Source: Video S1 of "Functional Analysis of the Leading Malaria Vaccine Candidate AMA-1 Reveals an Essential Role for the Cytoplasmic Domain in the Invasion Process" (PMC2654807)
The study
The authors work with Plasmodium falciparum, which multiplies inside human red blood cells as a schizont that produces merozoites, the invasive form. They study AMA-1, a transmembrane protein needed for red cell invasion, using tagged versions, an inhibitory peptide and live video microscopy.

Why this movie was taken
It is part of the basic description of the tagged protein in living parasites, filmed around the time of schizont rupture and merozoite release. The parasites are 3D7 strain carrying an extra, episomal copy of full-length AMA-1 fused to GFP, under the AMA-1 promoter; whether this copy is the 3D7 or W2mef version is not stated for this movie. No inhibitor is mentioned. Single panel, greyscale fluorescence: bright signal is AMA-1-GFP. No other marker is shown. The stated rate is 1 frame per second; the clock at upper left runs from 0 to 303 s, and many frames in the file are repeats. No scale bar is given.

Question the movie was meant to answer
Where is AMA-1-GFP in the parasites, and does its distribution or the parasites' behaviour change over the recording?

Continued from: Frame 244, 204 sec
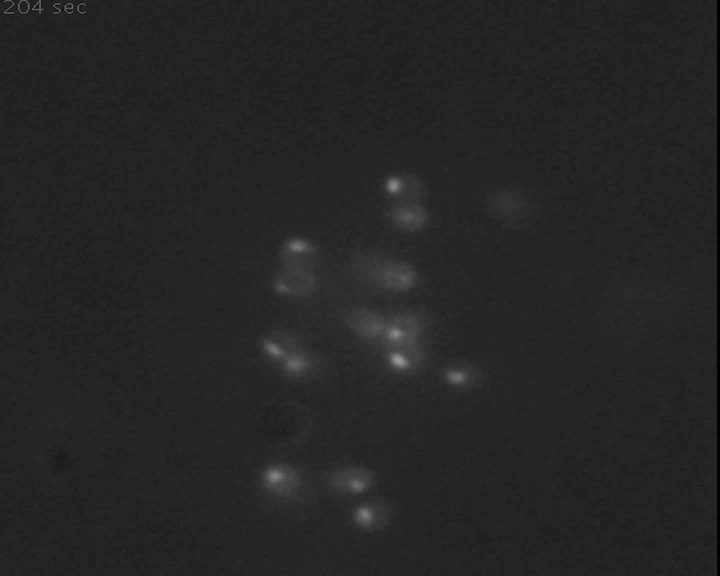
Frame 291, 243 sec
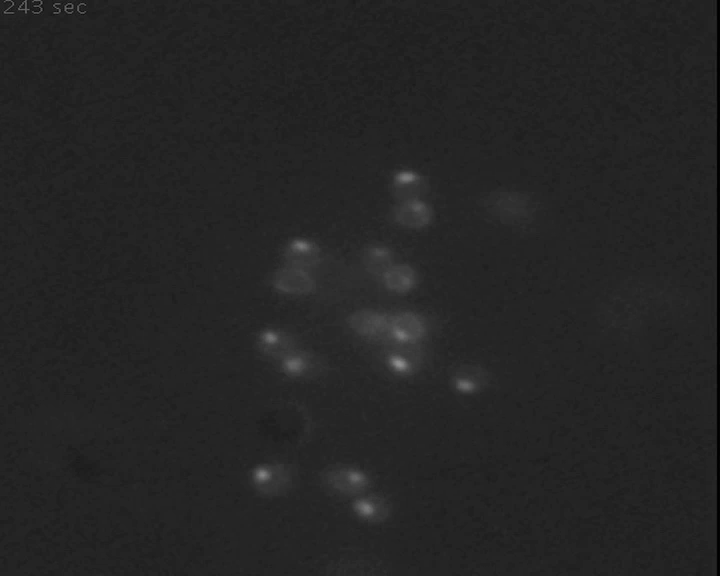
About three minutes after rupture, the merozoites still hold AMA-1-GFP in two pools, an apical store and a weaker signal around the cell, with no general shift from one to the other. The left-hand cell far below the group shows both: its store sits near the centre while the cell points along the line of view, swings to the upper edge at 225 s, returns to the centre, then reaches the lower edge by 234 s with a faint outline around the rest. By 243 s it lies on the left side, about a quarter turn farther round. A store that survives such turning has not emptied.

Outlines look clearer at 243 s in the lower cells of the top pair and of the pair above the clump, but they waver between frames, so focus and rotation may explain this. The lower cell of the upper left-hand pair keeps its outline and loses its marginal spot, through final emptying or a turn.

The merozoite beside the clump almost vanishes at 216 s, then returns to nearly the same place, blurs and sharpens again. Repeated return suggests a loose tether, though diffusion near the glass remains possible.

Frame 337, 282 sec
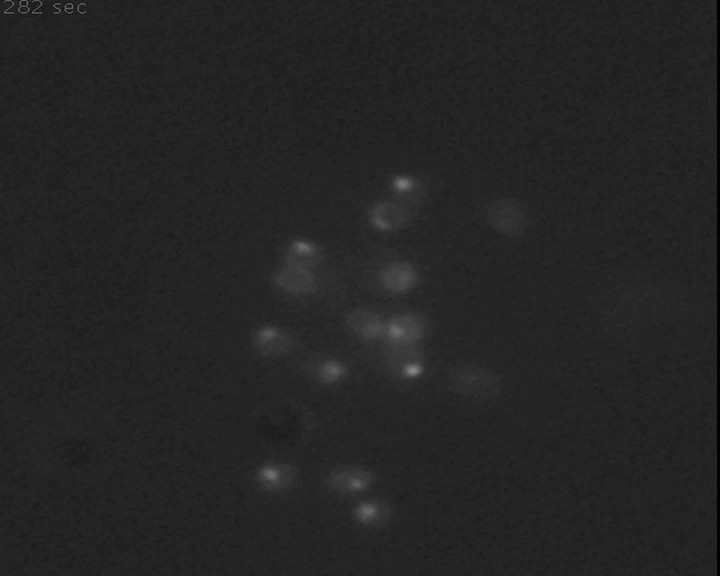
AMA-1-GFP stays divided between apical stores and cell outlines about 3.7 minutes after rupture, while contacts between siblings keep giving way. The lower left-hand pair rocks side by side until 261 s; by 267 s one merozoite has moved about a body length away and then stays there. A step followed by rest fits a weak contact breaking, then resettling on the glass, rather than gliding.

The lowest clump merozoite swings its sharp store from one side of its hazy body to the other, so it has turned without emptying. The lower cell of the top pair keeps its outline, now with a brighter crescent on the opposite edge, suggesting both pools persist. The merozoite beside the clump and the upper cell of the pair above it fade, probably by leaving focus.

Outlines do not disappear generally. That cannot exclude ectodomain shedding: if GFP is on AMA-1's cytoplasmic tail, it would remain with the merozoite after cleavage.

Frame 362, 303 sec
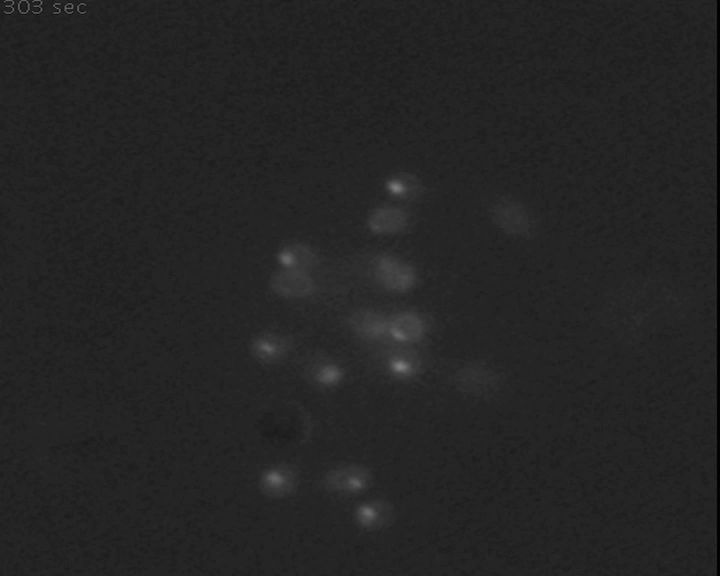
About four minutes after rupture, the merozoites still hold AMA-1-GFP in two pools, and the changes here come mostly from cells turning rather than protein moving. In the upper left-hand pair, the upper merozoite's store swings from its far edge across to the left side between 291 and 303 s, exposing a faint outline around the rest of the cell. Its partner keeps an outline with no clear store. The clump merozoite just above the brightest, lowest one shows a round outline throughout, while the store on its left side stretches into a short crescent along its lower edge from 297 s, so one cell can carry both pools.

The upper cell of the pair above the clump regains a spot by 294 s, then blurs again, supporting loss of focus rather than of AMA-1.

The recording therefore ends with partial, uneven surface AMA-1 and no clear gliding or invasion. Because crowding could have hidden faint rims before rupture, it cannot fix when translocation began.

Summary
AMA-1 is known to be made late in schizogony, kept in apical micronemes and moved to the merozoite surface around egress, where it helps the parasite enter a red cell. Here the schizont held its merozoites in fixed positions until 48 s, with AMA-1-GFP in compact stores, probably micronemes. The merozoites then rearranged into an arch, and rupture between 57 and 63 s scattered them. Stored pressure and membrane tension probably drove that burst. The group widened steadily to about 66 s, more slowly to 72 s, and had stopped by 75 to 78 s; the merozoites then jostled, turned and came loose piecemeal, as expected from diffusion and local flow. Most early hazes and apparent rims resolved into defocus or overlap. The first convincing outline with a bright pole appeared at 108 s and kept both features to 123 s; more cells showed outlines by 126 to 165 s. Thereafter most merozoites barely travelled but still rocked and turned, and a dark body, probably the residual body, lay among them. At 303 s many kept an apical store, while some also, or mainly, showed a cell outline. I saw no clear gliding or invasion.

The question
The movie answers this partly. AMA-1-GFP clearly starts in compact stores (0 s) and mostly remains there after rupture (75 s), so egress does not require bulk relocation. Outlines at 108, 126 and 165 s, and outlines with or without a store at 303 s, support surface AMA-1 in some merozoites. Behaviour clearly changes: confinement, abrupt release at 57 to 63 s, then tumbling and settling. Progressive movement from store to surface is not established: from about 138 to 303 s the share of signal in compact spots stays nearly constant while the whole signal dims, as bleaching would do. No single cell was followed convincingly through it, and focus, rotation and crowding before rupture all interfere. In other work AMA-1 could reach the surface inside schizonts whose exit was blocked with E-64 (PMC3649973), and merozoites secreted it when moved to low potassium like that of plasma (PMC2816683), so discharge before or after rupture is possible. Without membrane or microneme markers, the outline cannot be assigned firmly to the plasma membrane.

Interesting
1. Sibling merozoites differ: at 303 s, in the upper left-hand pair, one keeps a store and its partner shows only an outline. Microneme discharge may be triggered cell by cell, or expression from the episome may vary. I am moderately sure they differ and unsure why. Fast 3D imaging with a surface marker and a calcium reporter, using AMA-1 tagged at its own locus, would test this.

2. Merozoites rearrange for up to 9 s before dispersal (48 to 57 s), perhaps because the vacuole membrane breaks first. The motion is fairly certain; the cause is a guess. Labelling both membranes, or blocking the final host-membrane break with E-64, would test it.

3. A dark body with a faint bright edge is glimpsed among the left-hand merozoites at 108 s, tumbles beneath them from 126 s, and stays between the left-hand and far-below cells to 303 s. It is about one and a half merozoite lengths across, and the companion brightfield movie (Video S2) leaves a similar round body with dark pigment after rupture. It is therefore probably the residual body with haemozoin. Simultaneous brightfield or polarised-light imaging would identify the pigment.

